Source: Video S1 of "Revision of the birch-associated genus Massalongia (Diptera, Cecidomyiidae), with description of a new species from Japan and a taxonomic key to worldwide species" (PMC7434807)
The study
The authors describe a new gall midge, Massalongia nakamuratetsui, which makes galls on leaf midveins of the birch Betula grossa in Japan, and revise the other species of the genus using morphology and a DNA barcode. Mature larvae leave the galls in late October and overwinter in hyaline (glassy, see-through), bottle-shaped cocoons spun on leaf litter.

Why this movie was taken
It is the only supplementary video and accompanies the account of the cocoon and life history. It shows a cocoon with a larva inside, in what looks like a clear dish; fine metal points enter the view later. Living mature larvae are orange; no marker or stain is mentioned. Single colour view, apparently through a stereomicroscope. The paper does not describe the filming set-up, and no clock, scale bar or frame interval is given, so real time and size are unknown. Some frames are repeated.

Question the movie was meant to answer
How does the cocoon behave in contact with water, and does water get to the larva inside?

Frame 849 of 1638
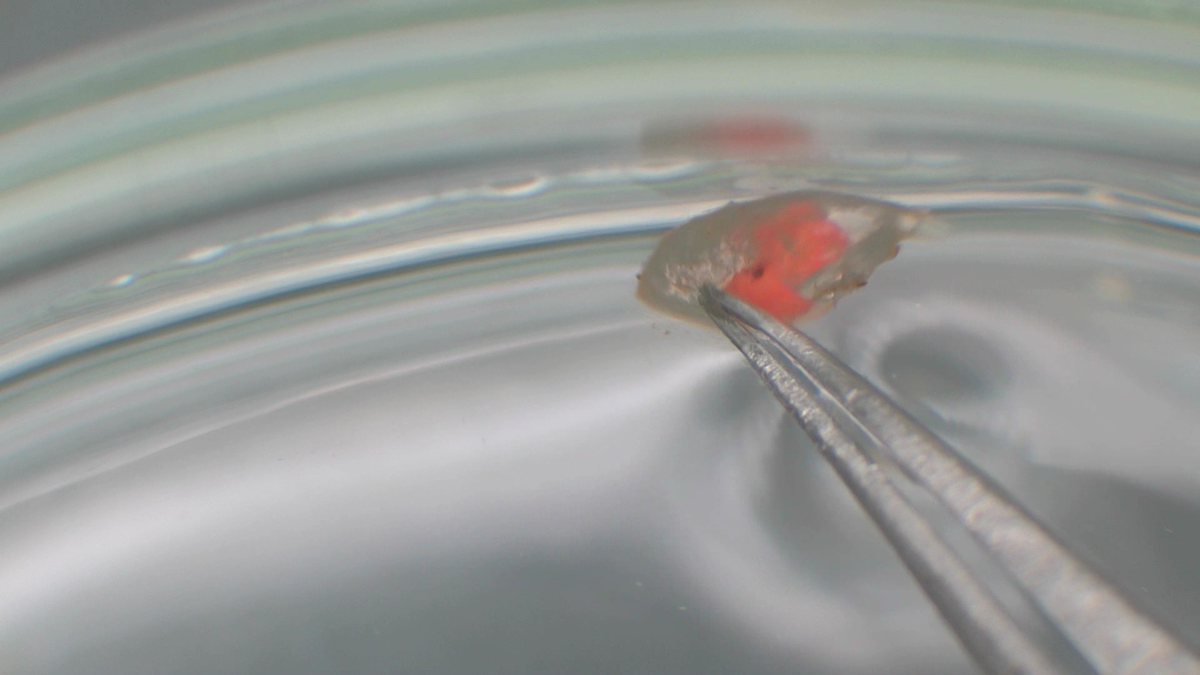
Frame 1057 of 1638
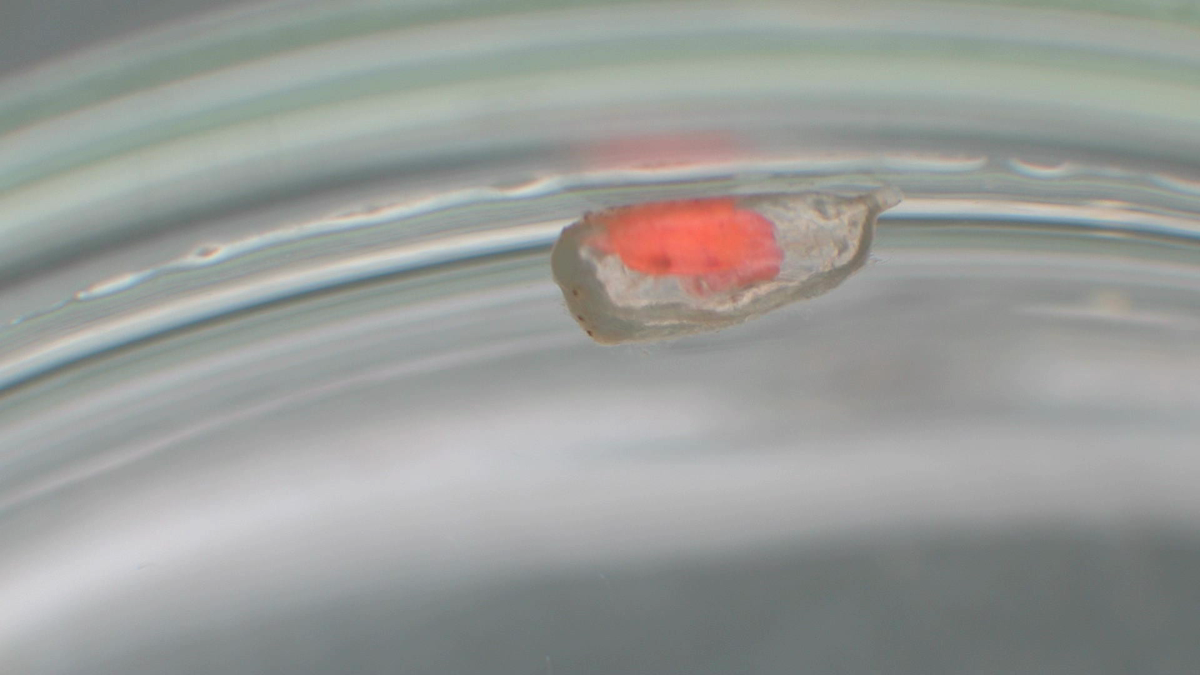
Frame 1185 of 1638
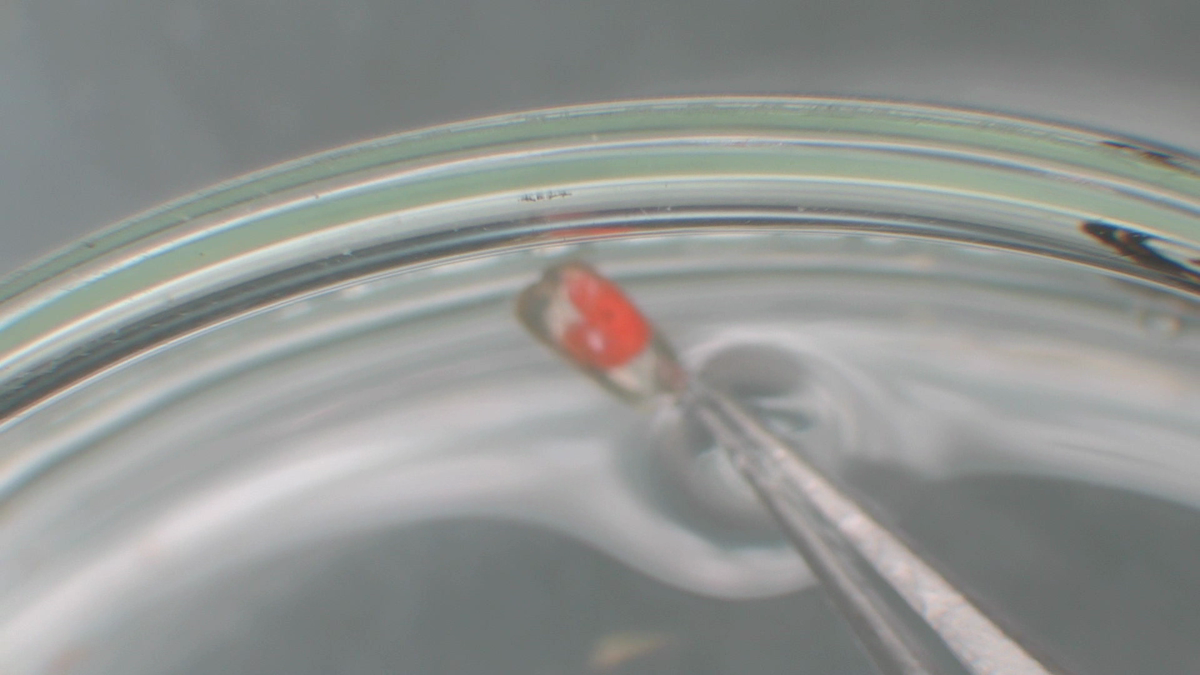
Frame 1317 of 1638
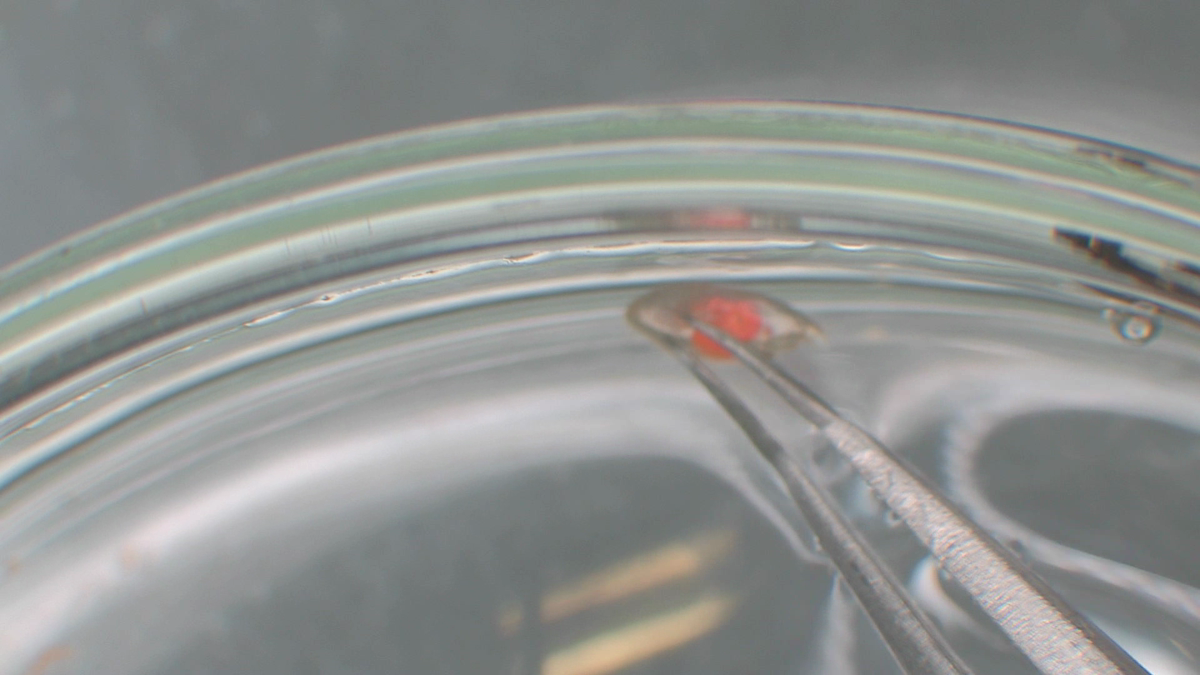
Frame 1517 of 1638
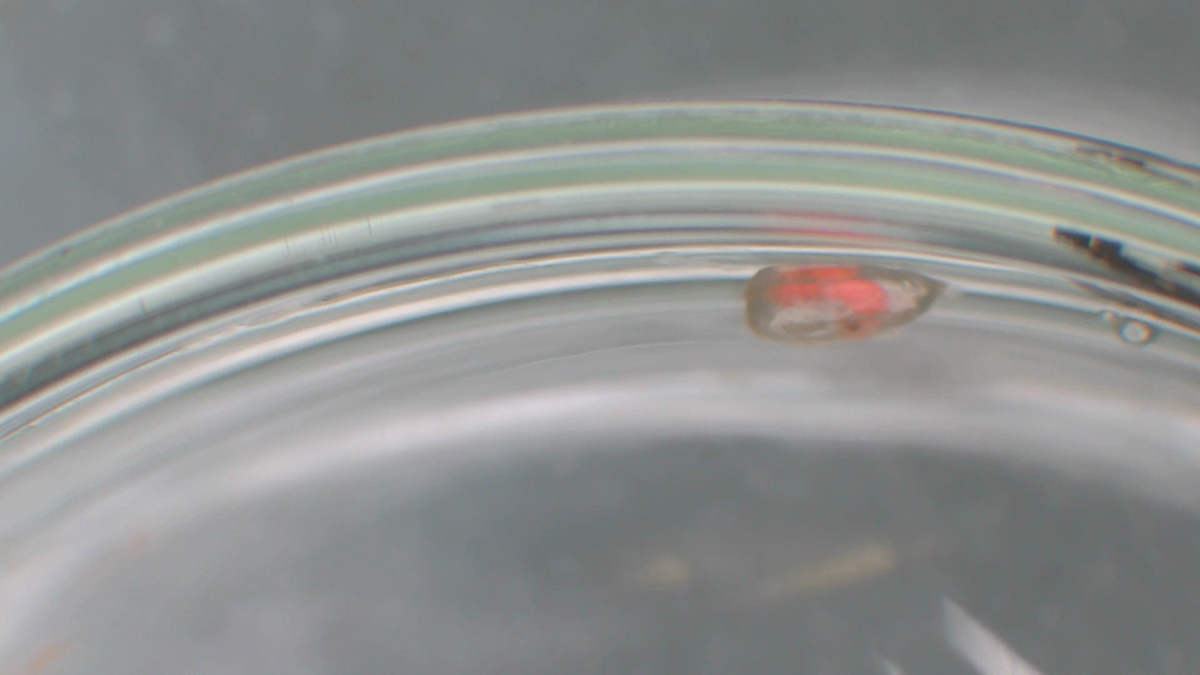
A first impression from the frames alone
The pale zone gains over the smooth larval window, possibly gas spreading rather than water entering. Frames: at 748-842 the larva shows a broad smooth part. At 1403-1450 the visible larva is L-shaped, cut by a pale patch with nearly straight edges. At 1543 only a narrow smooth column reaches the rim, and by 1590 a streaked veil covers the larva. The notes report narrowing with the same specks uppermost, so rolling alone is a weak explanation. Inference: an L-shaped outline is unlikely to be the true body shape, so the pale layer probably hides part of the larva. Smooth windows may be where larva and wall are optically joined by contact or liquid, and pale areas where gas or loose lining scatters light. If so, shrinkage means lost contact or spreading gas, the opposite of progressive flooding. Small rolls, larval sliding or seepage elsewhere remain possible.

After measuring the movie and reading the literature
Pinched cocoon loses its clear patch, bubbles once
In one see-through gall midge cocoon handled with forceps in water, the clear patch through which the larva shows became smaller even when the same side faced the camera, and in one of about 20 handlings a bubble appeared at the tip of the bottle neck; that the bubble came from inside was not tested.

Gall midge larvae of Massalongia overwinter in glassy bottle-shaped cocoons, which the paper calls waterproof on the strength of this movie. The first reader saw the smooth orange view of the larva shrink, a pale zone gain, and suspected gas rather than water.

Two things limit the claim. The decisive tests, dye, gas injection or depth imaging, cannot be run on a film. And the L-shaped outline is not a late event: it is there at 253-259 and 511-526 and disappears when the cocoon rolls back. Roll therefore explains part of what was reported.

It does not explain all. I sorted frames by whether a dark speck on the cocoon sits low or high in the outline and measured strongly orange area in a box fixed to the speck. With the speck low, 7 early frames give 0.39-0.42 and 5 late ones 0.15-0.27. With it high, 5 early frames give 0.53-0.60 and 5 late ones 0.09-0.30. No late frame reaches an early one, over five early and five late visits, at two thresholds. Total red falls less, so at the end the larva is mostly veiled, not gone.

The change is tied to handling more than to time in water. In the one clean rest run, 31 frames over 745-835, the area stays at 0.55-0.59. In three inspected contacts new pale patches or cut outlines appear within a few frames. But four handlings between 349 and 577 left the matched window almost unchanged, so a touch does not always do it.

One event bears on gas. At 1555 the neck tip is bare; at 1558, during a pinch beside the neck, a bubble sits on it. After release it shrinks from about 57 to 38 pixels and then stays constant. Cavity gas passing the neck and partly returning is the simplest reading. It was seen in 1 of about 20 handlings, often with the neck hidden, and air carried by the forceps remains possible.

So the narrowing is confirmed, and gas in the cocoon is plausible and agrees with the silver look of trapped air elsewhere. Gas steadily gaining ground is not supported: the bubble would mean less gas inside while the veil is larger. Lost contact and creasing by handling is the better account. Whether water entered is not shown either way.

The passages read do not report this, and Fig. 3 shows a still cocoon with a similar pale band. One cocoon, one bubble and rough handling keep the interest modest.

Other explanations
1. Roll alone, about 12%. For: it makes L shapes reversibly at 253-259 and 511-526. Against: late frames are lower in both view groups, without overlap; but sorting was by eye.
2. Larva moved or turned inside, with little gas change, about 15% as main cause; probably contributes. For: larva looks displaced during pressing at 847-880. Against: at 1573-1630 most red is still in place under a veil.
3. Water seeping in, creased wet lining as the veil, about 5%. For: gas that leaves may be replaced. Against: no front seen, stable at rest. Not excluded without dye.
4. Focus, zoom or exposure, about 3%. Against: 607 and 796 agree across a 1.6-fold zoom; late frames 1573-1630 are sharp.
5. For the bubble only: air carried in by the forceps, about 20%. For: tips cross the surface and carry drops or bubbles at 361-373, and it happened only once. Against: none at 1549-1555, it sits on the neck tip away from the tool, and it shrinks on release.

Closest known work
Nearest: PMC7434807 (opened): same cocoon and movie, claims waterproofing. Left as new: the clear patch shrinks at matched view after handling, and one bubble at the neck tip during a pinch.
PMC5453153 (opened): air held on submerged repellent surfaces looks silvery; same optical sign, fabrics not cocoons.
PMC3667359 (opened): water spider bell of silk and hydrogel holds bubbles that cannot pass its wall; gas behind silk, but spun and filled under water.
PMC13728221 (opened): translucent cocoon of another fly with proteins that may resist water; no gas release in the passages read.
Searches cover titles and abstracts of open papers and found no gas release through a gall midge cocoon neck.

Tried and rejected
My first version compared 421-832 with later frames as if views were equal and gave a sevenfold loss; the check found L shapes at 253-259 and 511-526, so comparison is now within two views. Whole-movie colour area, largest component, automatic circle fit and horizontal edge extent were unreliable for this. The final window loss after 1570 is no longer claimed as strong, as it depends on threshold. Overall collapse of the cocoon not claimed. The loop at the neck at 1438-1444 is when the cocoon appears lifted to the surface and was not counted as a bubble.

